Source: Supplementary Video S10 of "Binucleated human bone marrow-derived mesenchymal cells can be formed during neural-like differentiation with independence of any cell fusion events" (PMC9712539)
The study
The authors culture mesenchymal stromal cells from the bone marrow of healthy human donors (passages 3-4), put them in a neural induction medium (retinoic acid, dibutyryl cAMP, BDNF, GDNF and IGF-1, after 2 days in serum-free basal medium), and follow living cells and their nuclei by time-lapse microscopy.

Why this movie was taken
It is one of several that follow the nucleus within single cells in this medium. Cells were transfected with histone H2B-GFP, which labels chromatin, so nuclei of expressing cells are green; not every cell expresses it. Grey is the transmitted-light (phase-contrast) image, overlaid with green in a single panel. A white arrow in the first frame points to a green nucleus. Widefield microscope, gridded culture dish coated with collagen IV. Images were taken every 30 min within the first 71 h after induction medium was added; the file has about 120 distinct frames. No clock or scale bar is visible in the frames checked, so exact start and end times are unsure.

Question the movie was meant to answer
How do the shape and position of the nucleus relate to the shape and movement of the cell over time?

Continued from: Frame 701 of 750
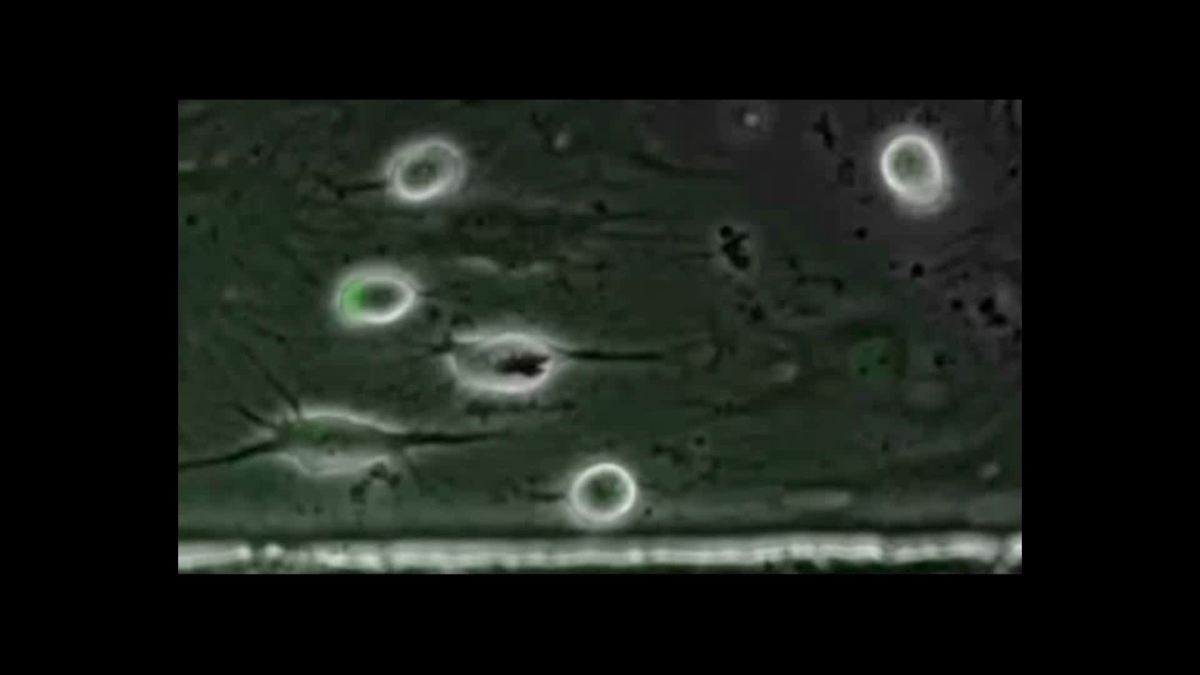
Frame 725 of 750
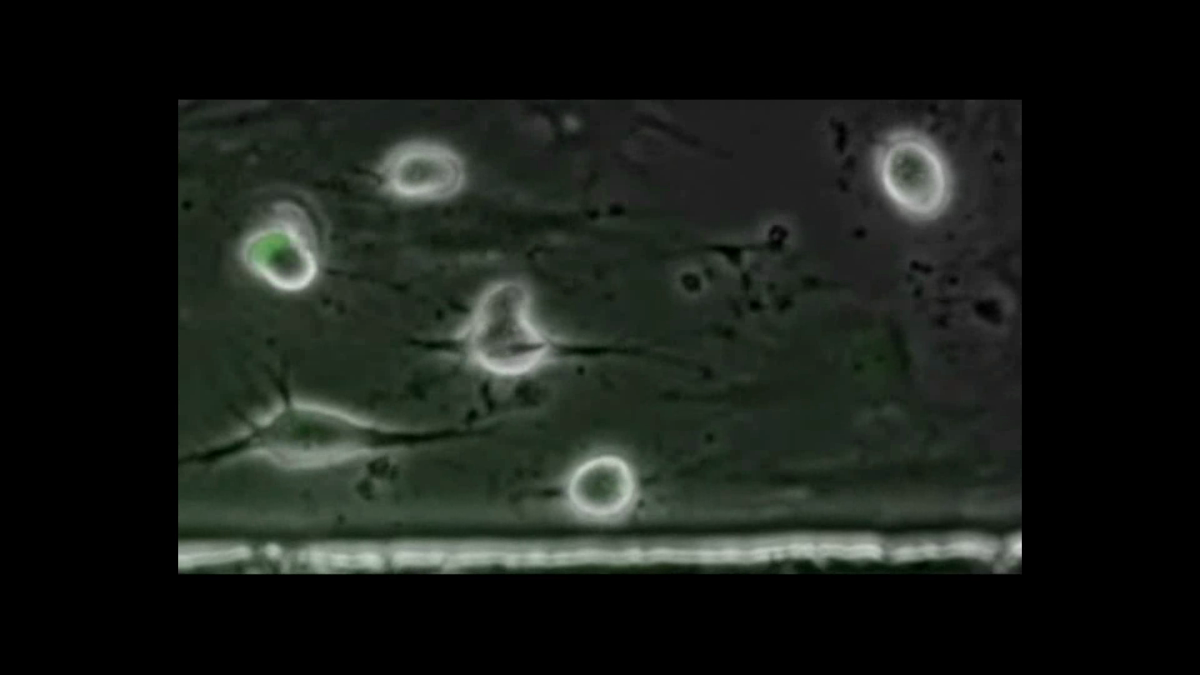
The arrowed cell continues nucleus-first, covering a little over another body length at a steady pace of almost half a body length per image, and tilts its nuclear end upward midway. A thin strand behind it is consistent with a retraction fibre. The H2B-GFP mass stays single and at the leading end, changing from a hollowed cap to a blunter, more compact block, so it keeps its front position as the cell reorients. A pale, layered lobe appears beside the nuclear end only in the last step; it could be a bleb or thin protrusion, or a floating body that has landed there.

The inclusion-bearing cell stays lens-shaped, then abruptly draws in from one arm and raises a rounded lobe that narrows into a taller knob. Its elongation was therefore not lasting respreading; cortical pressure or a nucleus pushing outward could raise the lobe. Its inclusion thins to a line, as a flattish aggregate turned edge-on would.

The former spindle cell stays flattened between broad arms, so its respreading holds, while the cell beside the grid line remains round. The second labelled nucleus remains broad and faint in flat cytoplasm.

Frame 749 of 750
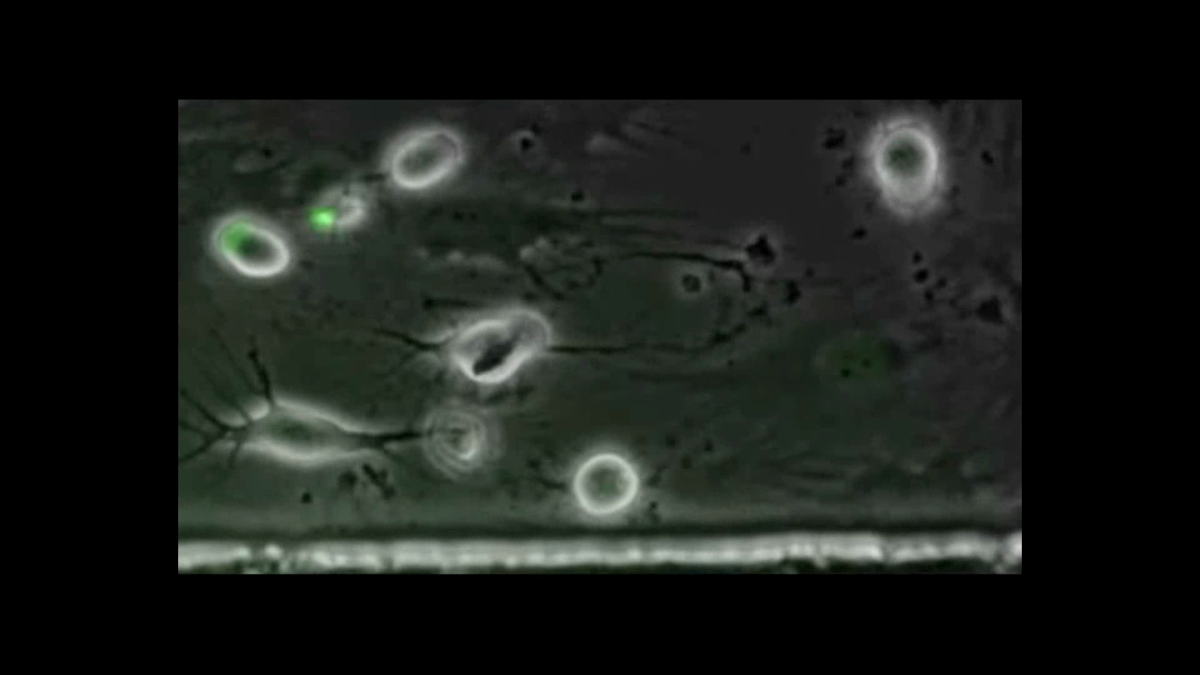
The arrowed cell keeps creeping nucleus-first, covering roughly half a body length, and settles into a smooth oval trailing a thin strand. Its H2B-GFP mass remains single at the leading cortex, so the cell ends the movie polarized and undivided. The layered lobe beside it vanishes in one step. Similar pale bodies appear and disappear elsewhere, so it was more likely floating debris than a bleb or protrusion. One passing round body carries H2B-GFP; a small, intense fragment appears last, suggesting condensed chromatin from a dying cell.

The inclusion-bearing cell absorbs its knob into an oblique oval, again a reversible protrusion, while its inclusion broadens from a line to a patch as it turns. The respread former spindle cell extends and multiplies fine processes from its arm base, suggesting active outgrowth, though neurite-like shape alone does not establish neural identity. The cell beside the grid line ends round, as it has been since it first balled up. The second labelled nucleus stays broad, with clear nucleoli, in flat cytoplasm. Nuclear shape and position thus follow cell contraction, spreading and travel here, without proving which drives which.

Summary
Nuclear shape in spread stromal cells generally reflects adhesion and actomyosin tension, resisted by lamina and chromatin. Here the cells begin flat, with a smooth oval H2B-GFP nucleus (frame 1). The file holds about 98 distinct images; at 30 min each they span about 49 h. By frames 95-163 (about 6-10 h), many cells retract into thick, bright bodies between thin arms, possibly in response to the medium or stress. The arrowed nucleus becomes eccentric, loses nearly half its projected area as its cell rounds, and moves around the body. Between frames 209 and 463 (13-30 h) it enters a separate lobe, briefly and partly returns, then remains there. From about frame 463 (30 h) the cell travels nucleus-first, about three body lengths in 4 h, stalls against a neighbour around frames 525-633 (34-41 h), then continues to the end. Its chromatin stays undivided. The second labelled cell contracts temporarily (about frames 355-655, 23-42 h), then flattens. Other cells raise lobes, stay round or respread, so the response is asynchronous and partly reversible.

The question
The movie answers partly. Nuclear shape follows cell state: the nucleus is a broad oval in flat cytoplasm (frame 1), capped or bean-shaped in a rounded body (frames 125, 225), rounded within its own lobe (frame 487), and a crescent or blunt cap during travel (frames 663-749). Nuclear position changes within the cell (frames 163-341) and later marks the leading end. The second nucleus became eccentric as its cell contracted (frame 463) and stayed broad once it flattened again (frames 663-749). However, nuclear displacement began before visible contraction by frame 95, and the nucleus stayed in front while travel stalled at frame 549. Causation is unresolved: there are two followed nuclei, overlap, and no cytoskeletal marker.

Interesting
First, the arrowed cell leads with its nucleus with or without a neck, and without a neighbour (frames 487-525, 663-749). The nucleus might be pulled forward or pushed by rear contraction; passive drift of a loosely attached cell could contribute. In Dictyostelium, too, the nucleus lies toward the front, ahead of the centrosome (PMC9179490). I am confident of the arrangement, not the mechanism. Test with centrosome and actin markers, myosin inhibition and dominant-negative KASH.

Second, the inclusion-bearing cell repeatedly raises, moves and resorbs lobes while its inclusion seems to turn (frames 201-333, 441-749). Some last for hours, whereas ordinary blebs retract in 1-2 min (PMC4632591), and in another recording of this study similar lobes are filled by the H2B-GFP nucleus. A moving nucleus may therefore raise them, as in the arrowed cell; sustained cortical pressure is the alternative. I am confident of the lobes, only moderately of a nuclear cause. Test by labelling every nucleus together with membrane and myosin, imaged faster.

Third, the forked spindle cell balls up for only one image (frame 549), then respreads and multiplies fine processes (frames 571-749), while the cell beside the grid line stays round for about 35 h (frames 209-749). Neighbours in the same medium thus take different courses, perhaps because residual adhesions differ; neural identity is not shown. I am fairly confident of outgrowth. Test with tubulin and paxillin imaging, neural markers, and serum-free controls without inducers.

